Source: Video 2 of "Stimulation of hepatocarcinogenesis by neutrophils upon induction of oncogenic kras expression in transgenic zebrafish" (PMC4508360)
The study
The authors use doxycycline to switch on an oncogene, EGFP-tagged kras V12, in the hepatocytes of zebrafish larvae, and study how neutrophils respond and what they do.

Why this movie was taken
It is the control for a matching movie of an oncogene-carrying larva. It shows a live 8 days post-fertilization kras−/lyz+ sibling, which lacks the oncogene transgene but was also given doxycycline (in the study, 20 µg/ml from 3 days post-fertilization). Neutrophils are red (DsRed under the lysozyme C promoter). Grey is the transmitted-light image of the larva. The liver carries no fluorescent label in this genotype and is not marked in the frames seen. Single panel, confocal time-lapse covering one hour; frame interval and scale are not given.

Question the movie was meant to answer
How do neutrophils move within and around the liver area in a larva without the oncogene?

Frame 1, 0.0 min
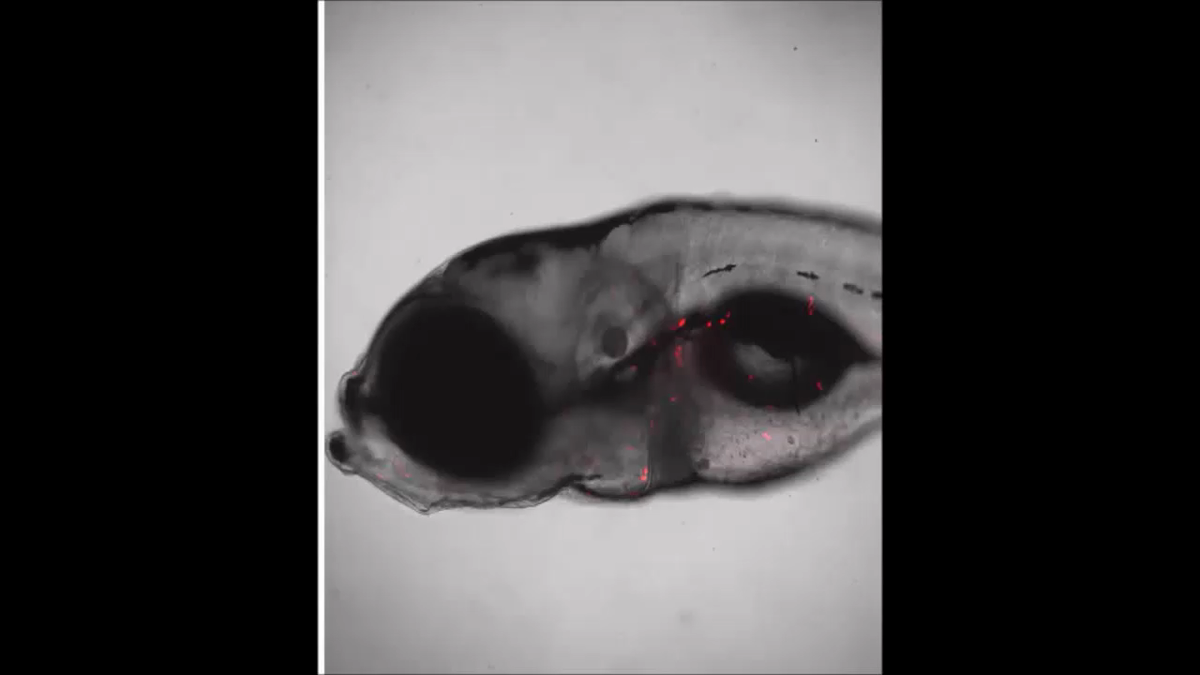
In this larva, neutrophils occupy tissue that carries no oncogene, giving the baseline against which recruitment to a kras V12 liver can be judged. Neutrophils are fast, amoeboid innate immune cells. In younger zebrafish, those in the head come mainly from the early rostral blood island, while those made in the tail's blood-forming tissue mostly stay there (PMC10427629); by 8 days the kidney probably adds more. Almost none circulate in uninjured young larvae (PMC7604347), so most movement should be crawling through tissue. Wounds, microbes or stressed cells can draw them in with chemical cues, and oncogene-expressing hepatocytes might do the same. Doxycycline is present here too, so the control also accounts for any effect of the drug itself.

At the start, the lyz-driven DsRed marks a sparse, scattered population. Several neutrophils lie along the pigmented strip between the ear and swim bladder, probably near the head kidney; others sit behind the gill and heart region and around the swim bladder, and at least one lies in the granular belly tissue below it. The liver is unlabelled here, but in the matching oncogene larva it fills the space between the gill chamber and the front of the swim bladder, so it probably includes the dark tissue in front of the granular belly. Only a few neutrophils occupy that area, with no dense cluster, which fits uninflamed tissue. One frame cannot show which cells are crawling, circulating or resting, or whether they are inside the liver or overlying it.

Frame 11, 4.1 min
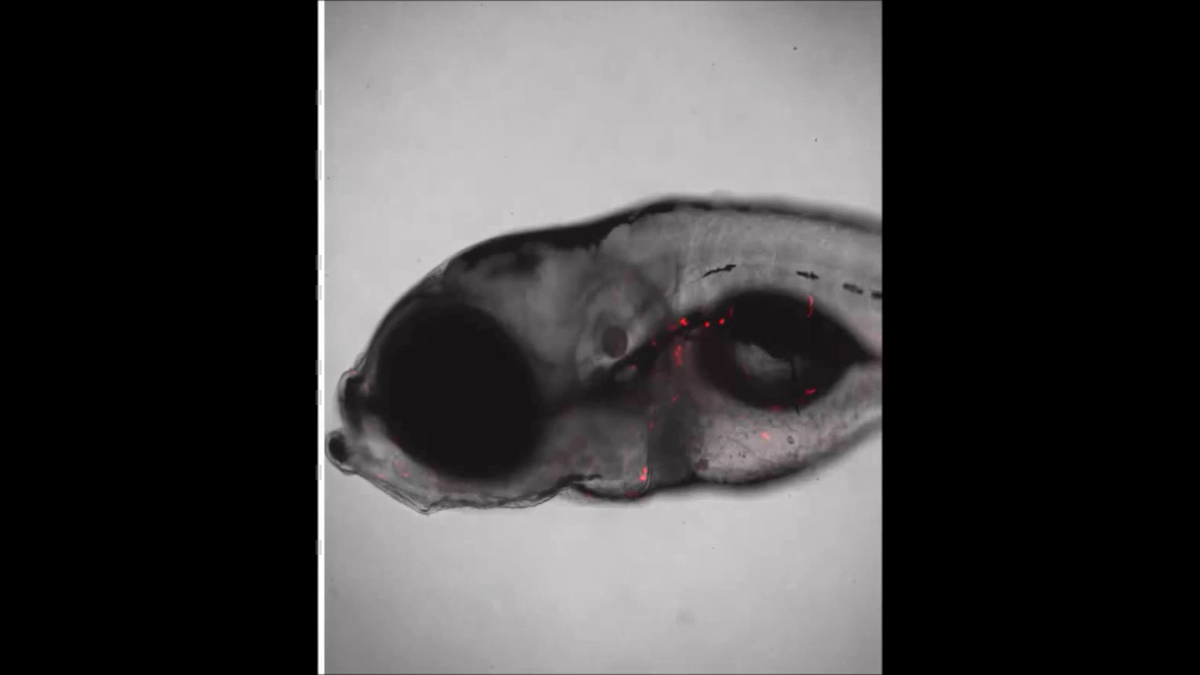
The neutrophils are mostly staying put, though a few are actively crawling, as expected of resident cells surveying healthy tissue. The clearest mover lies along the rear lower edge of the swim bladder: it begins compact and upright, turns and stretches along that edge by about 2 min, and shifts roughly one cell length forward. This points to amoeboid crawling rather than transport in blood, which would sweep a cell away within seconds. Underneath, actin probably pushes out a new front while myosin contraction pulls in the rear. The neutrophil at the upper swim bladder bends without travelling, so it may be probing while still anchored.

Near the presumed head kidney, two rounded neutrophils barely move while a neighbour spreads, so shape and activity differ even among close cells. The neutrophil in the belly tissue and those at the rear of the gill region also hold their places. No stream converges on the probable liver area, so these four minutes show local movement without visible recruitment.

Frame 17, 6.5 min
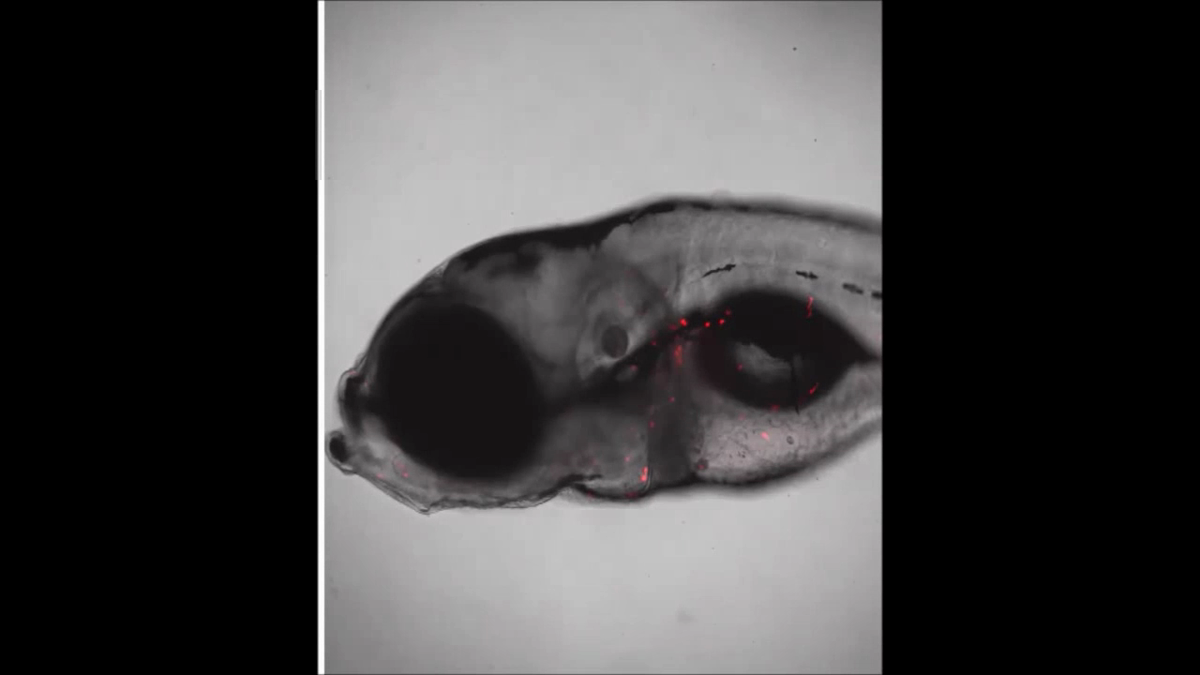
One neutrophil now crawls clearly, while most of the others change shape more than position. The faint cell over the front part of the swim bladder, present since the start, is stretched over nearly two cell lengths at 4.1 min; its forward, dorsal end then brightens as its rear dims, and by 6.5 min it has rounded up at the new site. This is amoeboid movement in one stride: an actin-rich front probably extended, and contraction brought the body after it.

The cell at the rear lower edge of the swim bladder, the clearest crawler earlier, hardly advances now: it swings from lying along the edge to a slant, with its rear-facing end raised. It is probably pausing and re-polarizing, as neutrophils often do without a strong, steady attractant gradient. The upper swim bladder neutrophil straightens from its bend but stays in place, which supports anchored probing.

The rounded neutrophils near the presumed head kidney, the belly cell and the bright cell behind the gills stay put. Faint DsRed spots strengthen in the gill region and at the lower front of the belly; these may be cells crawling or moving into focus. Neither marks a build-up in the probable liver area, so there is still no sign of directed recruitment.

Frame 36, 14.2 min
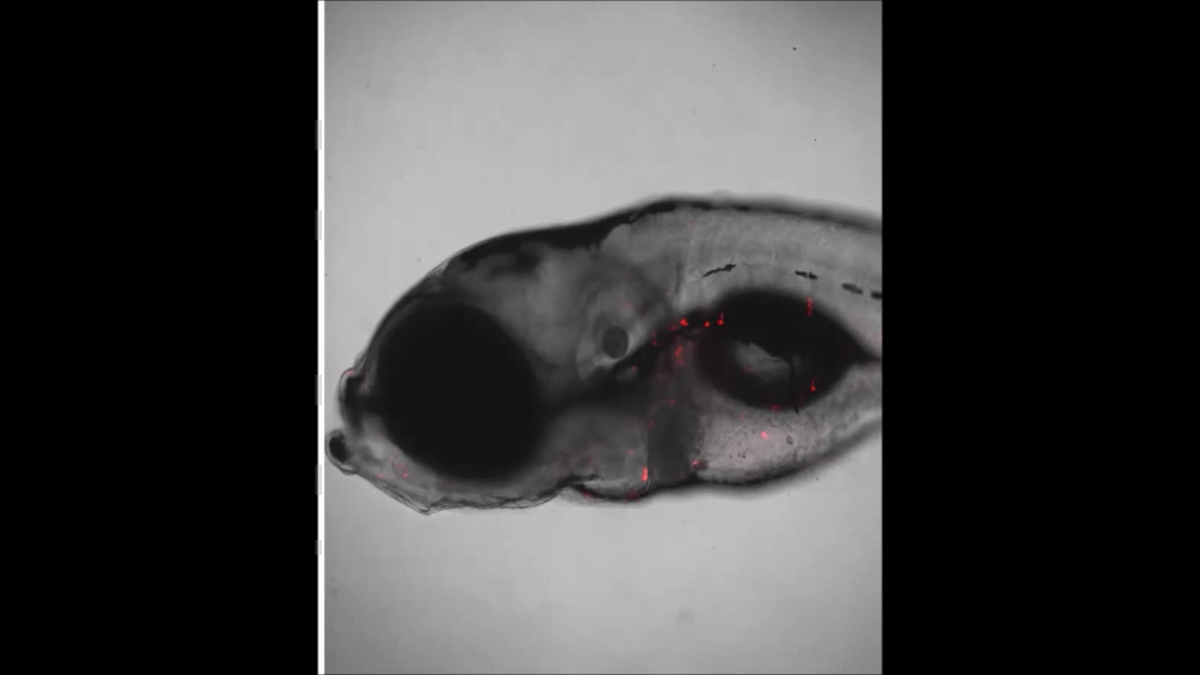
Individual neutrophils keep repolarizing within their own neighbourhoods rather than moving together toward the probable liver area. The cell at the rear lower edge of the swim bladder shows this best: it draws in its slanted body, is nearly round by 10.5 min, then extends dorsally by 13 min with almost no net travel. Probably one actin-rich front collapses under myosin contraction before another forms, as expected when no attractant fixes its direction.

The faint cell over the front of the swim bladder stretches again from about 9 min and moves rearward by about a cell length, retracing part of its earlier path. Near the presumed head kidney, a dim neighbour links to the rearmost bright cell at 8 to 9 min, parts from it by 10.5 min, then comes down against it by about 14 min; the bright cell stays put. A neutrophil in the dorsal tissue behind the ear appears abruptly at 11.4 min, holds its place and is gone by 14.2 min, perhaps through a change of depth or a brief stop in a vessel.

In the dark tissue of the probable liver area, a second faint spot sits beside a persistent one from about 12 min. DsRed at the lower front of the belly, behind the heart, brightens by about half and edges forward. These single-cell changes are not recruitment.

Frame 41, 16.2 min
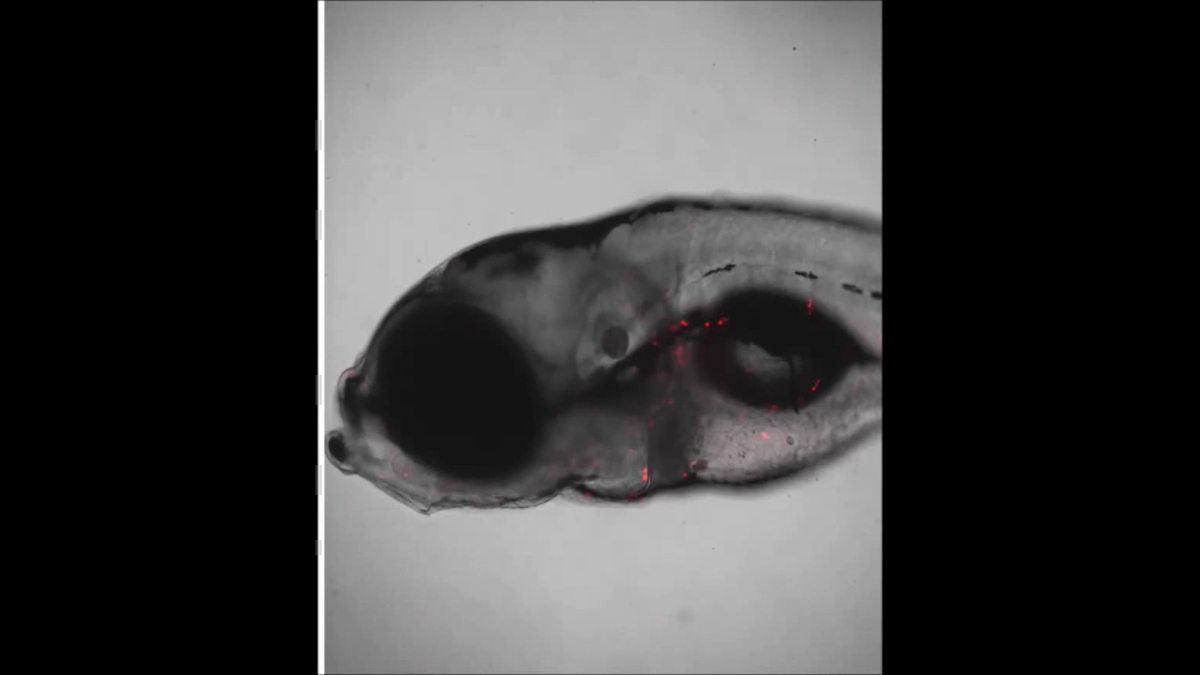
The neutrophils continue to change shape and direction locally, with little travel. Near the presumed head kidney, the dim neighbour resting against the rearmost bright cell swings from its dorsal side to its rear side by 16.2 min, over the front of the swim bladder, while the bright body and the two rounded cells ahead stay put. The two may be touching cells or may only overlap in depth. At the rear lower edge of the swim bladder, the dorsal extension lengthens and tilts rearward by 16.2 min. That cell is probably building a new actin-rich front while adhesions or a contracted rear hold the body back.

Behind the heart, a second DsRed spot is visible from 15.4 min, just ahead of and below the earlier one, which persists. This could be a neighbouring neutrophil crawling or moving into focus, or a lobe of the same cell. Either way, it is a single local change: the belly neutrophil holds its place, and no stream forms toward the probable liver area.

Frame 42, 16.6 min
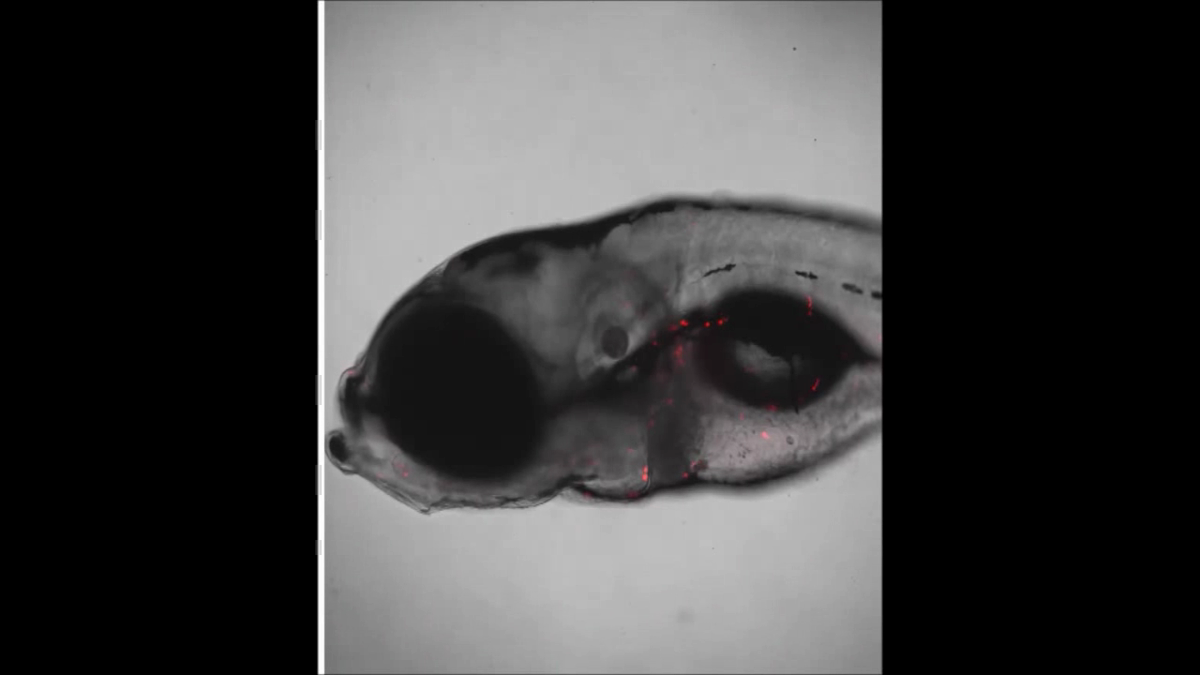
The neutrophils did not visibly relocate over these roughly 25 seconds, so this interval adds a short baseline of cells holding position. The cell at the rear lower edge of the swim bladder keeps its rearward-tilted dorsal extension, and the rearmost bright cell near the presumed head kidney stays beside its two rounded neighbours. The belly neutrophil and the bright cell behind the gills also remain in place, as do the DsRed spots behind the heart.

Remaining in place for this long fits cells lodged or crawling slowly in tissue, or stuck to a vessel wall, rather than carried freely in blood. Their actin fronts may still be remodelling, but small differences in outline here are too slight to read as new protrusions. No neutrophil visibly advances toward the probable liver area, though so short an interval is only weak evidence against slow recruitment.

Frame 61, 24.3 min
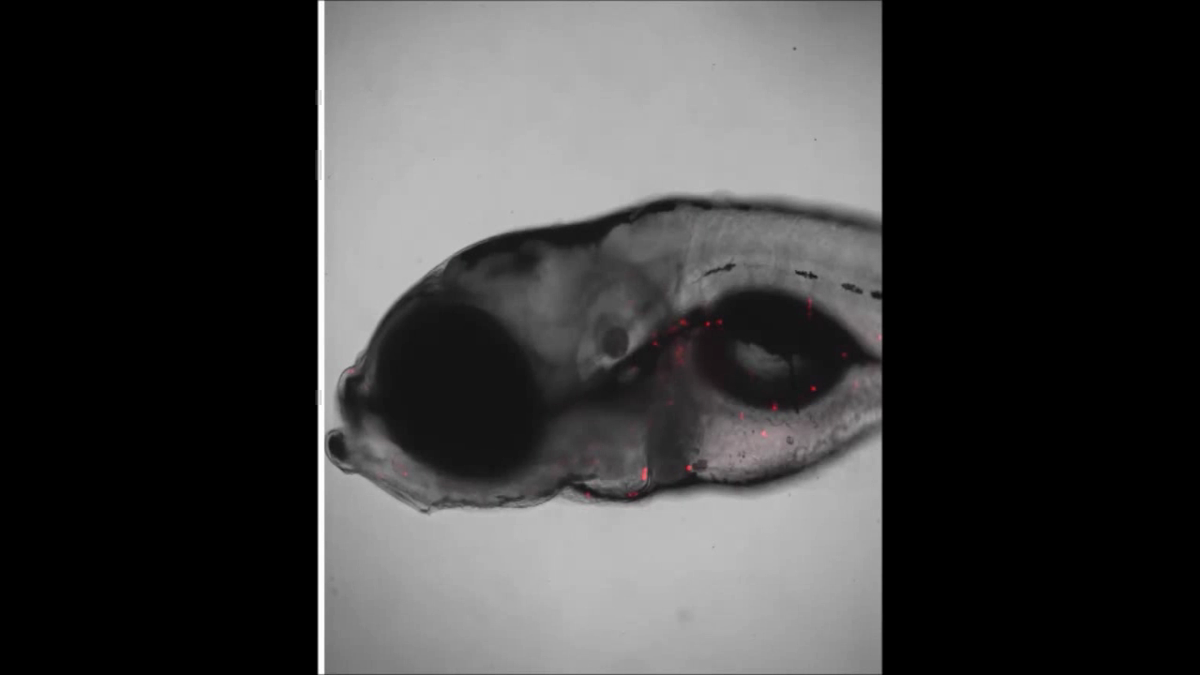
Several neutrophils withdraw protrusions and round up without leaving their sites, so local exploration still ends in little net travel. At the rear lower edge of the swim bladder, the cell has largely drawn in its dorsal extension by 17.8 min, puts out a new one from the opposite side, forward and ventrally, from about 18.6 to 21 min, and is nearly round by 23.5 min. Such a reversal suggests that a new actin-rich front formed where the rear had been, with no attractant steady enough to sustain either. The neutrophil under the middle of the swim bladder also changes from spread to compact and bright by 24.3 min. Near the presumed head kidney, the dim signal beside the rearmost bright cell shrinks and is no longer distinct by about 20 min, whether by retraction or by moving out of focus.

Behind the heart, the paired DsRed spots draw together into one by about 22 min, so two lobes of one neutrophil or two touching cells are both possible. A spot at the rear tip of the swim bladder brightens gradually from about 20 min, through slow arrival or a focus change. The belly cell stays put, and no neutrophils converge on the probable liver area.

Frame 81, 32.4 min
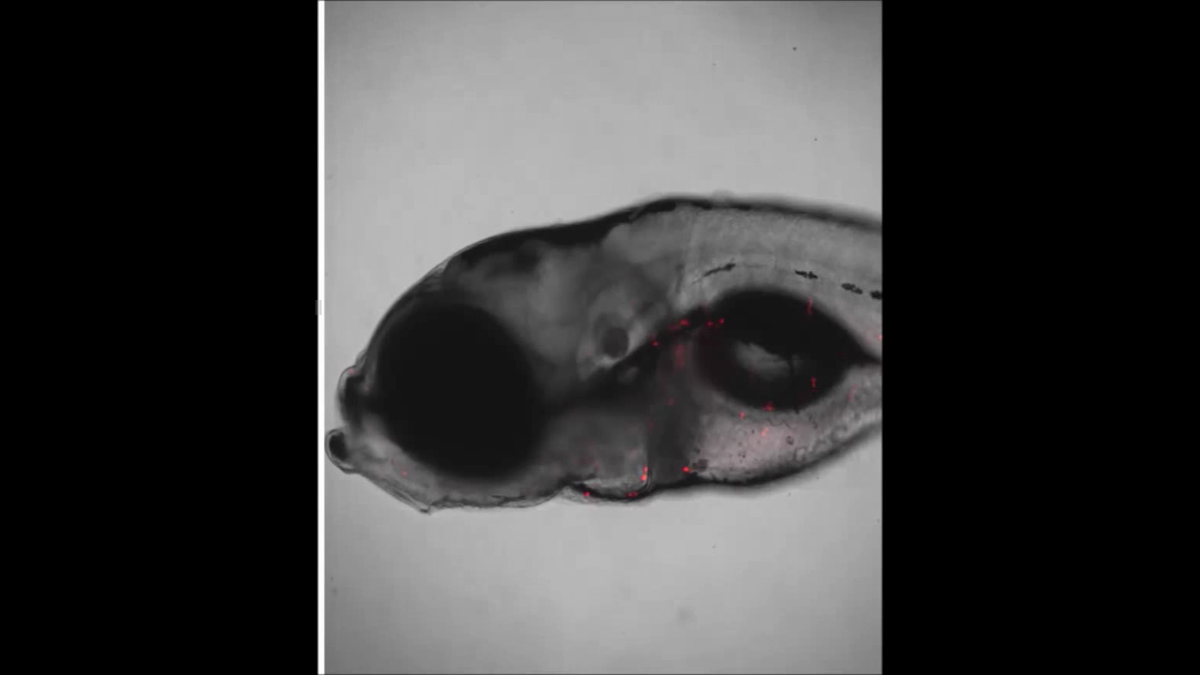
The neutrophils begin another round of polarization after a quiet spell, and the belly cell now takes part. Having held one compact form, it stretches obliquely toward the swim bladder by 29.6 min, with its DsRed signal spread along a thinner body. This shows that its long stillness was rest, not an inability to move. The cell at the rear lower edge of the swim bladder stays round until about 29 min, then extends dorsally by 31.2 min, the same general direction it has tried before. Local tissue structure or adhesions may favour that path, while renewed actin growth probably drives the front.

Beneath the middle of the swim bladder, another neutrophil flattens and edges forward along the wall by less than a cell length, and the one at the lower front of the belly leans slightly forward with a short tail. The bright signal behind the gills separates again into two lobes, as at the start of the movie, so it may be two touching neutrophils rather than one cell changing shape. These differing directions fit independent surveying, with no convergence on the probable liver area.

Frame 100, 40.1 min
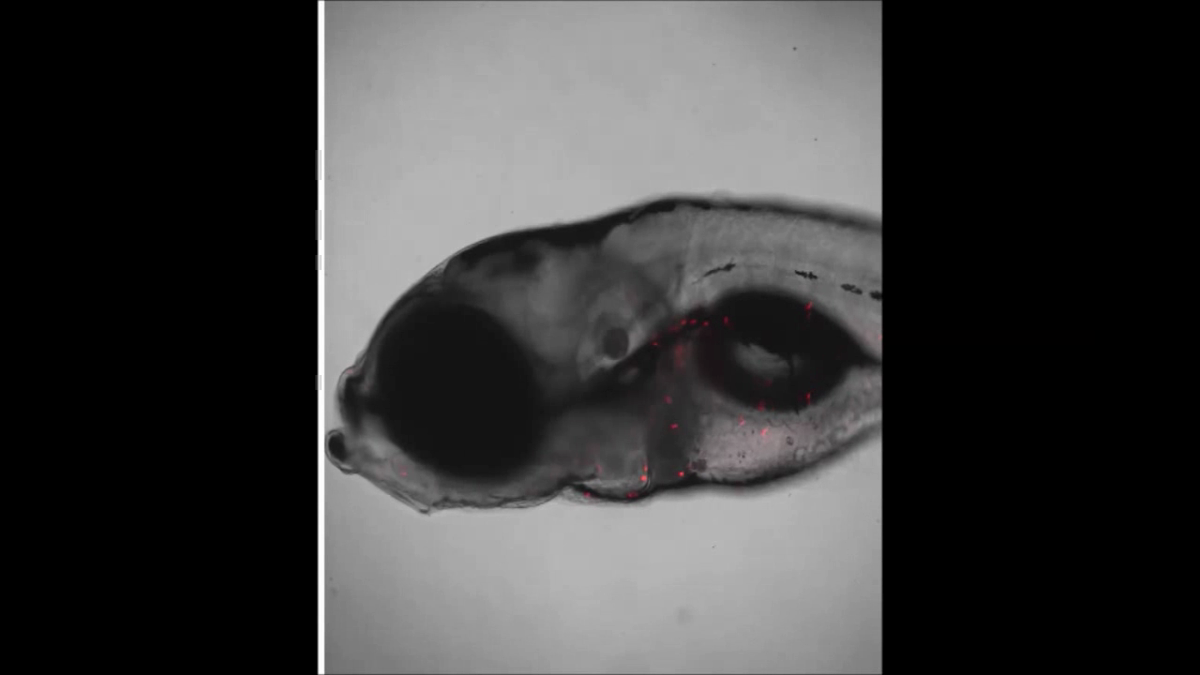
Two neutrophils now show clearly in the dark tissue between the gills and the granular belly, within the probable liver area. The upper one, faint there since the start, strengthens from about 36.5 min; the lower appears abruptly at 38.5 min and holds its place to 40.1 min. It may have crawled into focus; arrest from blood would also look like this, but is less likely because almost no neutrophils circulate in uninjured young larvae (PMC7604347). With no others following, this is not recruitment.

Two cells at the swim bladder make headway. Under its middle, a neutrophil advances about one cell length forward along the wall by 36.5 min, leaving a small trace at its old site until about 40 min. At the rear lower edge, the other withdraws its dorsal protrusion, stays round from about 35 to 38 min, then moves about one cell length forward and down, stretched nearly upright. That failed protrusion did not set its course, so contraction and renewed polarization probably redirected it. Near the presumed head kidney, an elongated signal resolves into two spots by 34.9 min, probably adjacent neutrophils separating, while the rearmost cell turns upright. The belly cell draws in at about 33 to 35 min and then stretches obliquely again in place.

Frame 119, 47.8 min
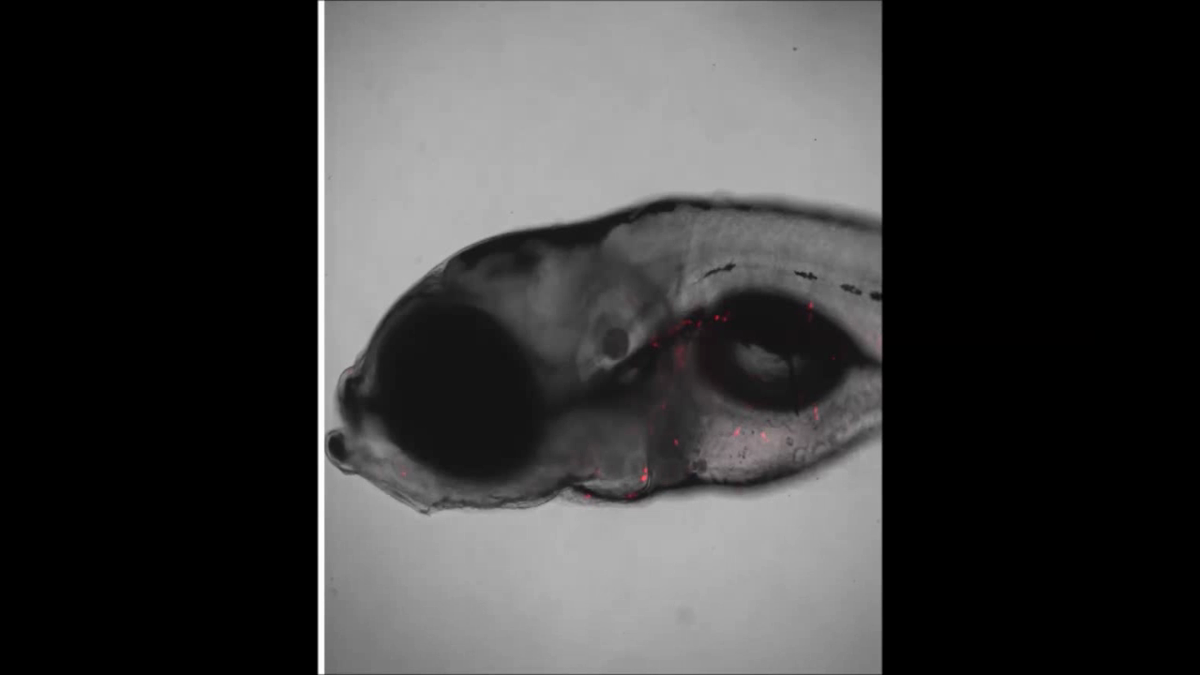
Several neutrophils are now crawling rather than only reshaping, but in different directions. The cell at the rear lower edge of the swim bladder slants along the wall by 43.8 min, then by 47.8 min stands upright just over one cell length further down, in the tissue below. It is probably sustaining one actin-rich front while the contracted rear lets go. Under the middle of the bladder, a neutrophil spreads and creeps forward by another cell length as its signal dims. Near the presumed head kidney, a neutrophil closes on the rearmost cell until they nearly touch, perhaps sharing a path or responding to a local cue.

In front of the granular belly, the lower of the two recent arrivals dims at 42.6 min, then lies stretched further ventrally with a tail reaching back toward its old site, so the same cell has crawled about one and a half cell lengths; it then holds there. The upper one fades. The neutrophil behind the heart crawls forward by more than a cell length, then drops out of view at about 47 min, probably by going deeper. A second belly neutrophil elongates, brightens and crawls ventrally to lie beside the first. These are individual cells entering and leaving view around the probable liver area, not accumulation.

